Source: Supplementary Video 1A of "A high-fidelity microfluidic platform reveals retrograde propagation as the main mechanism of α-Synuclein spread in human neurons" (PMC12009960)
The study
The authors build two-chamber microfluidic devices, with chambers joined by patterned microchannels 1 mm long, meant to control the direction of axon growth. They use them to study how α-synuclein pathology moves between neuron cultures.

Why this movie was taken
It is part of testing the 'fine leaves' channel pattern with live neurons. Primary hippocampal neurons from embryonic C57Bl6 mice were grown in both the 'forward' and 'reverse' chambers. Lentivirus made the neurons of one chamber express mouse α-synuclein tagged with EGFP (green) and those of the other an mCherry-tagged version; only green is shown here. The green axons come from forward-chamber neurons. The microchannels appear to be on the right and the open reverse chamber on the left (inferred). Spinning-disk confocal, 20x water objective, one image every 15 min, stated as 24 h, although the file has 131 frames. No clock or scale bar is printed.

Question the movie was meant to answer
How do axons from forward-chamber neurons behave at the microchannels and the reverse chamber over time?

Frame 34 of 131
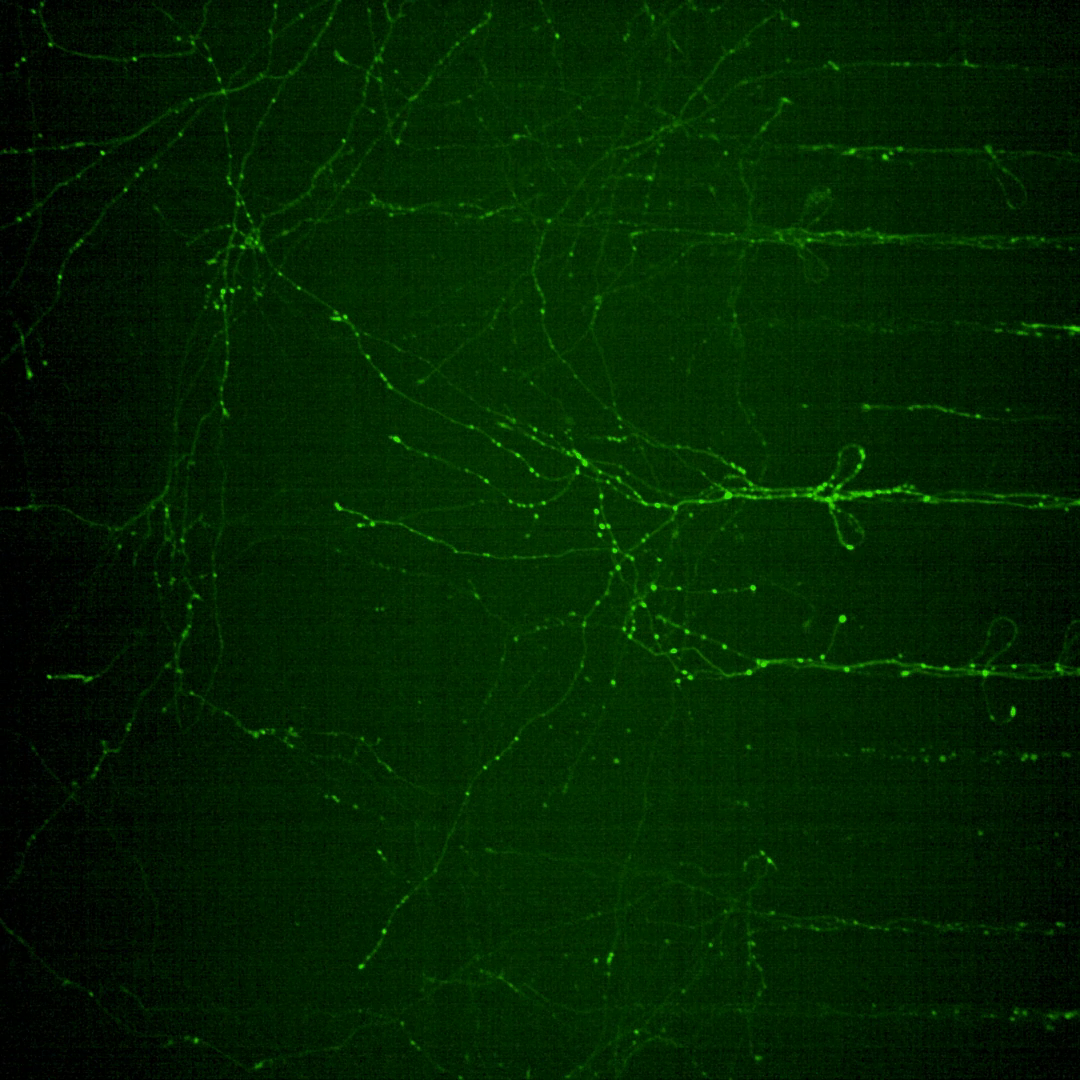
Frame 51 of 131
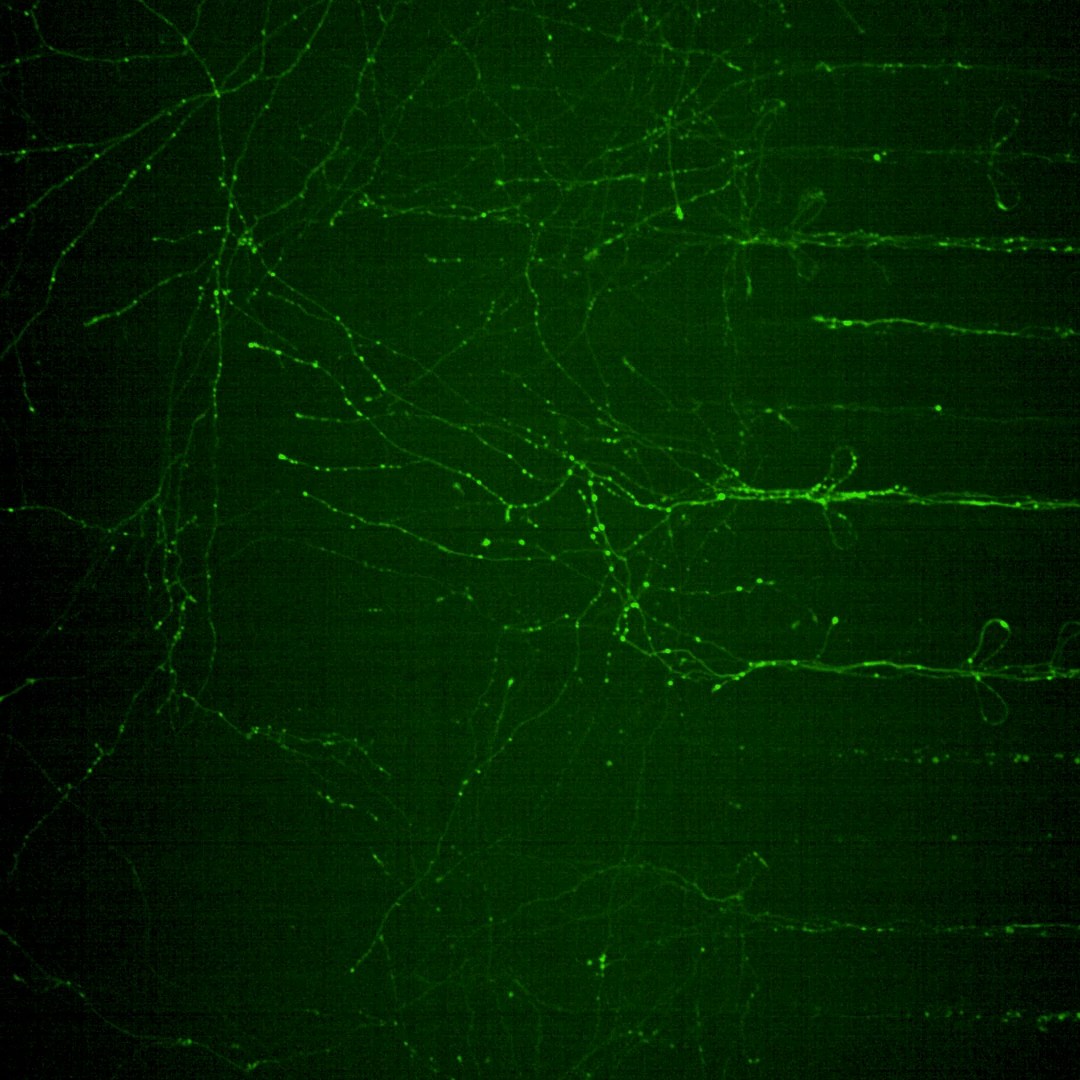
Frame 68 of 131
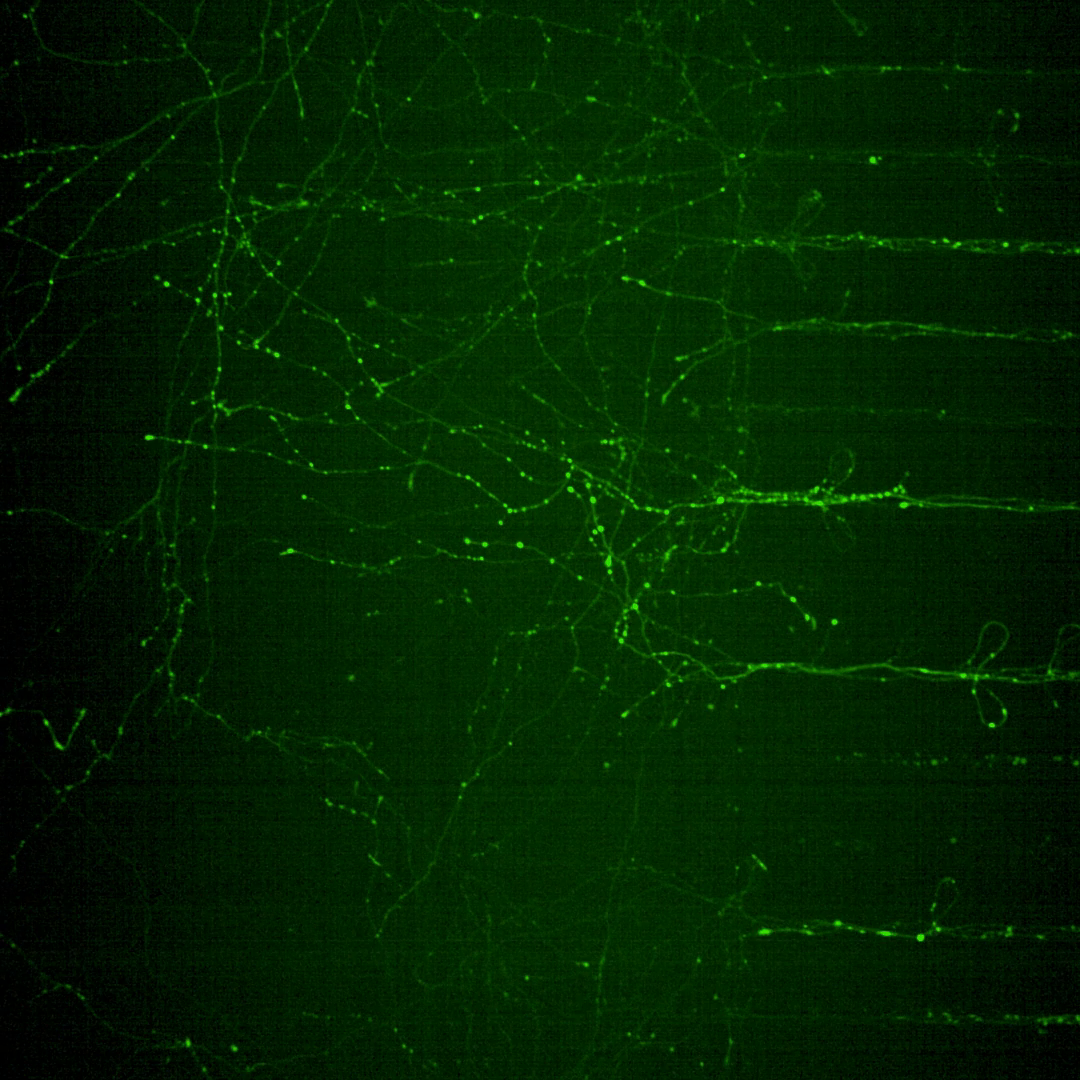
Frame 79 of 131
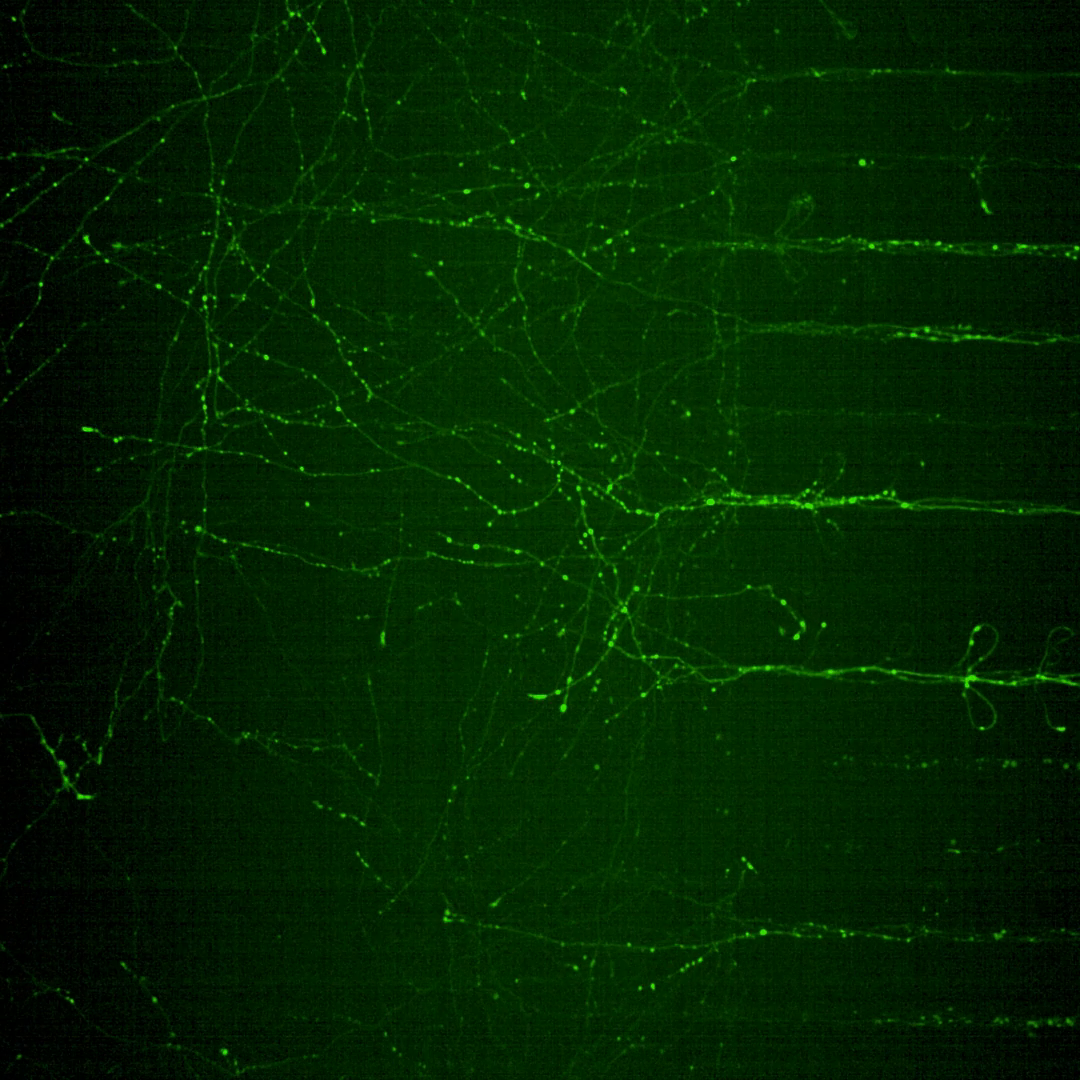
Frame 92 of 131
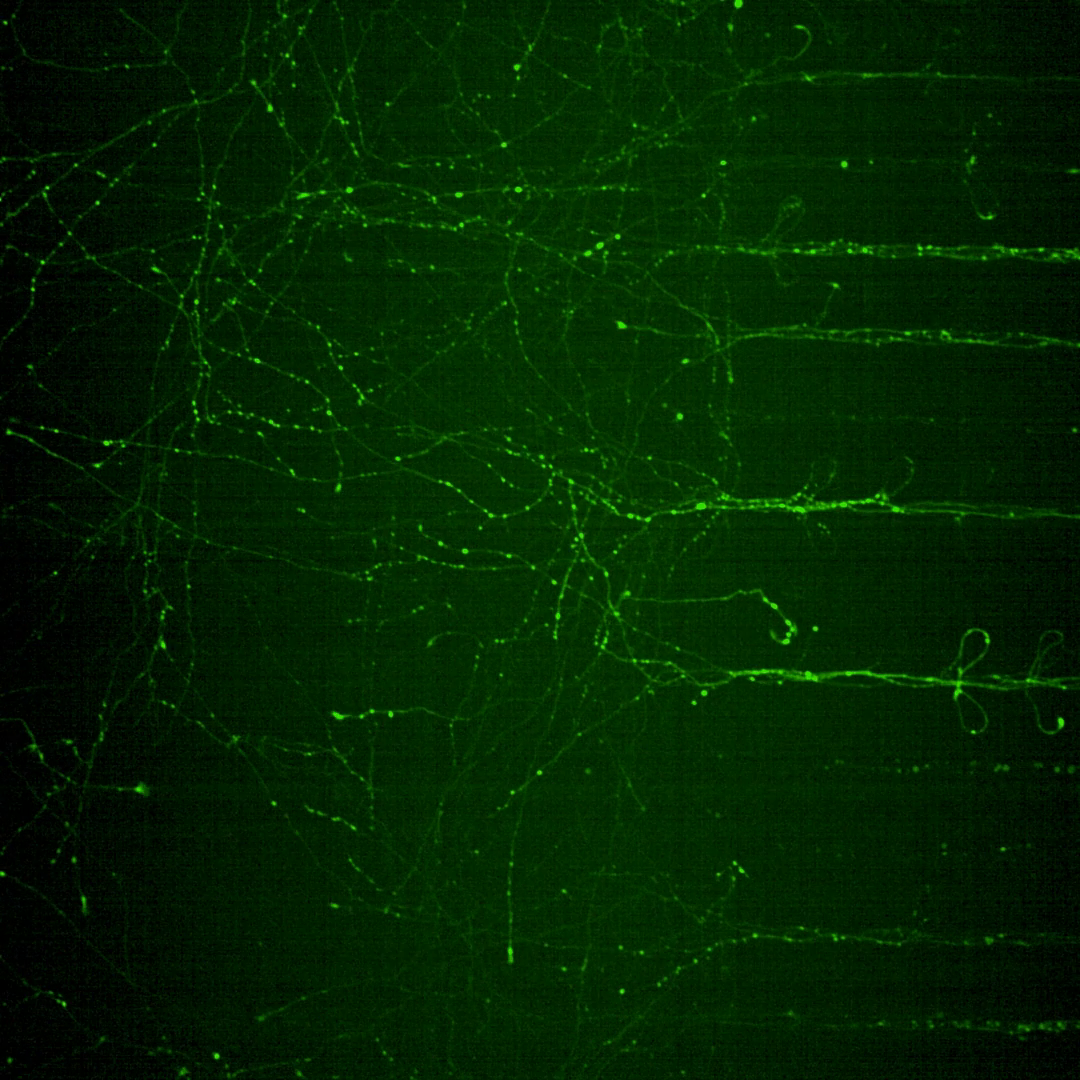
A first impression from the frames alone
A process inside the brightest channel may run backward one leaf interval, stop at the next leaf pair, then be turned into its leaf. Seen: the bundle is thick and heavily beaded from the mouth to the base of the next leaf pair inward, where extra processes end abruptly. Deeper in, only thinner lines continue. An end there bends toward the leaf by about frames 67-89 and hardly advances for many hours, then a loop outlines that leaf by about frame 100. Inference: one or more axons turned round by the first leaves, or re-entering at the mouth, grew toward the forward chamber and were caught by the next pair. That would be reverse growth inside a channel beyond the two re-entries in the notes. A branch from a forward-growing axon is the main alternative.

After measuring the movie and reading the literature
Forward axons also circle inside dead-end leaves
In a channel meant to let axons through one way, tips belonging to the forward neurons enter the dead-end side pockets and travel right round their walls, 8 complete laps in 4 pockets, but the backward run along the channel that the first reader suspected was not seen.

The device passes axons from a forward to a reverse chamber and diverts those going the other way into leaf-shaped dead ends. Here only forward-chamber neurons are green, so a green leaf outline is a forward neuron's process in a trap meant for others.

The main test goes against the first reader: the suspected backward run along the channel is not in the movie. The process ends already stand at the second leaf base in frame 1. Clear fronts run forward, about three in this channel and roughly eight or nine in the next. One bulb does move backward, but its thread is lit ahead of it, on the side of the forward cell bodies, and dim behind. That suits a retracting branch better than a growing tip, although a thin new axon could leave too faint a trail to detect.

What does happen is leaf entry. Stubs probe at frames 62-72; a tip then rounds the leaf at 73-87, and a brighter front goes round the opposite way at 90-100. This is not a one-off. Unrolled kymographs of five leaves show eight complete laps in four of them, seven beginning on the left wall. A reverse-originating axon in the companion movie also began on the left wall, in the one clear lap I could read. That would suggest arrival from the mouth side, but tips leaving one leaf also enter its partner along the left wall, so wall side does not settle origin.

In the next channel, one bright tip appears to pass from leaf to leaf of a pair, lower, upper, lower, upper, over frames 20-87. If it is one growth cone, it circles in a figure of eight for most of the movie. This is a single case, tied together by continuity between 15-minute frames; several tips, or label moving along existing loops, are not excluded.

The focal loop's parent stays open: an axon turned back near the mouth and a side branch of a passing forward axon are close to equal. Mechanism is untested.

The paper reports trapping and doubling back only for reverse-chamber axons. Green leaf loops are visible in Fig. 1E, and stained leaves in Supplementary Fig. 3B, without comment. The nearest outside study filmed neurites caught in traps and turning by up to 180 degrees. What remains new is modest: forward neurons' processes lap their own device's dead ends, in four leaves of one movie. The practical caution is that a filled leaf alone does not prove reverse origin. Sparse or photoconvertible labelling would decide parentage.

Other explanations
(a) Side branch of a forward axon: 0.45, see above. Against: the dots pre-date the front of frames 45-62.
(b) The bulb is a reverse-growing cone that fed the loop: 0.10. For: it parks ~15 px from the base as the loop begins. Against: still parked while the loop tip leaves from the dots; light is ahead of it, not behind. The trail test is weak, since the loop tip itself left only ~+7.
(c) Second focal lap is a second axon, not the first cone doubling back: about even. Brighter, but it starts when the first tip gets back (87-88).
(d) Moving label or swelling inside processes already there rather than growth: 0.15 for the first focal lap (leaf dark before; stubs extend and withdraw), about 0.35 for repeat laps along an existing loop, including part of the figure of eight.
(e) The figure of eight is several tips in sequence: 0.4. Handovers take 1 frame (54-55), about 4 (71-75) and about 7 (36-43); identity is by continuity only.
(f) Display, drift or focus artefact: <0.02.
(g) Green reverse-chamber neuron: <0.05; those carry mCherry, and the red channel is not in the file.

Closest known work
PMC12009960 (source, opened): trapping and doubling back of reverse-originating axons; here the labelled neurons are in the forward chamber.
PMC5688062 (opened), nearest outside paper: time-lapse of hippocampal neurites in asymmetric channels; backward neurites are caught in traps, some keep growing and turn by up to 180 degrees. Same trap behaviour; there the trapped neurites come from the Target chamber and no laps or figure of eight appear in the passages read.
PMC13174506 (opened, a check, preprint): growth cones in the prohibitive direction enter dead ends and must reroute; organoids.
PMC8900719 (opened): redirecting microstructures; related design.
PMC11497309 (opened; one introductory passage): abstract notes axons follow edges and avoid sharp turns.
PMC10146337, PMC8229331: abstracts only.
Left as new: source-chamber processes in their own device's traps, repeated laps, one apparent figure of eight. Search was limited to open titles and abstracts.

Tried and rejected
Tracing the focal loop to one parent: beaded bundle, dots and passing axon lie within 5-8 px and cannot be separated. Bulb as source of the loop: not supported. Trail test ahead versus behind the bulb: favours retraction, low power. Wall side as a marker of origin: 7 of 8 laps left first, but also after leaf-to-leaf transfer, and only 1 clear calibration lap in MOESM3, so not used as proof. Standstill at frames 67-89 and start at frame 26: rejected. Kymograph of the next channel for backward fronts: none found, counts against the reader.

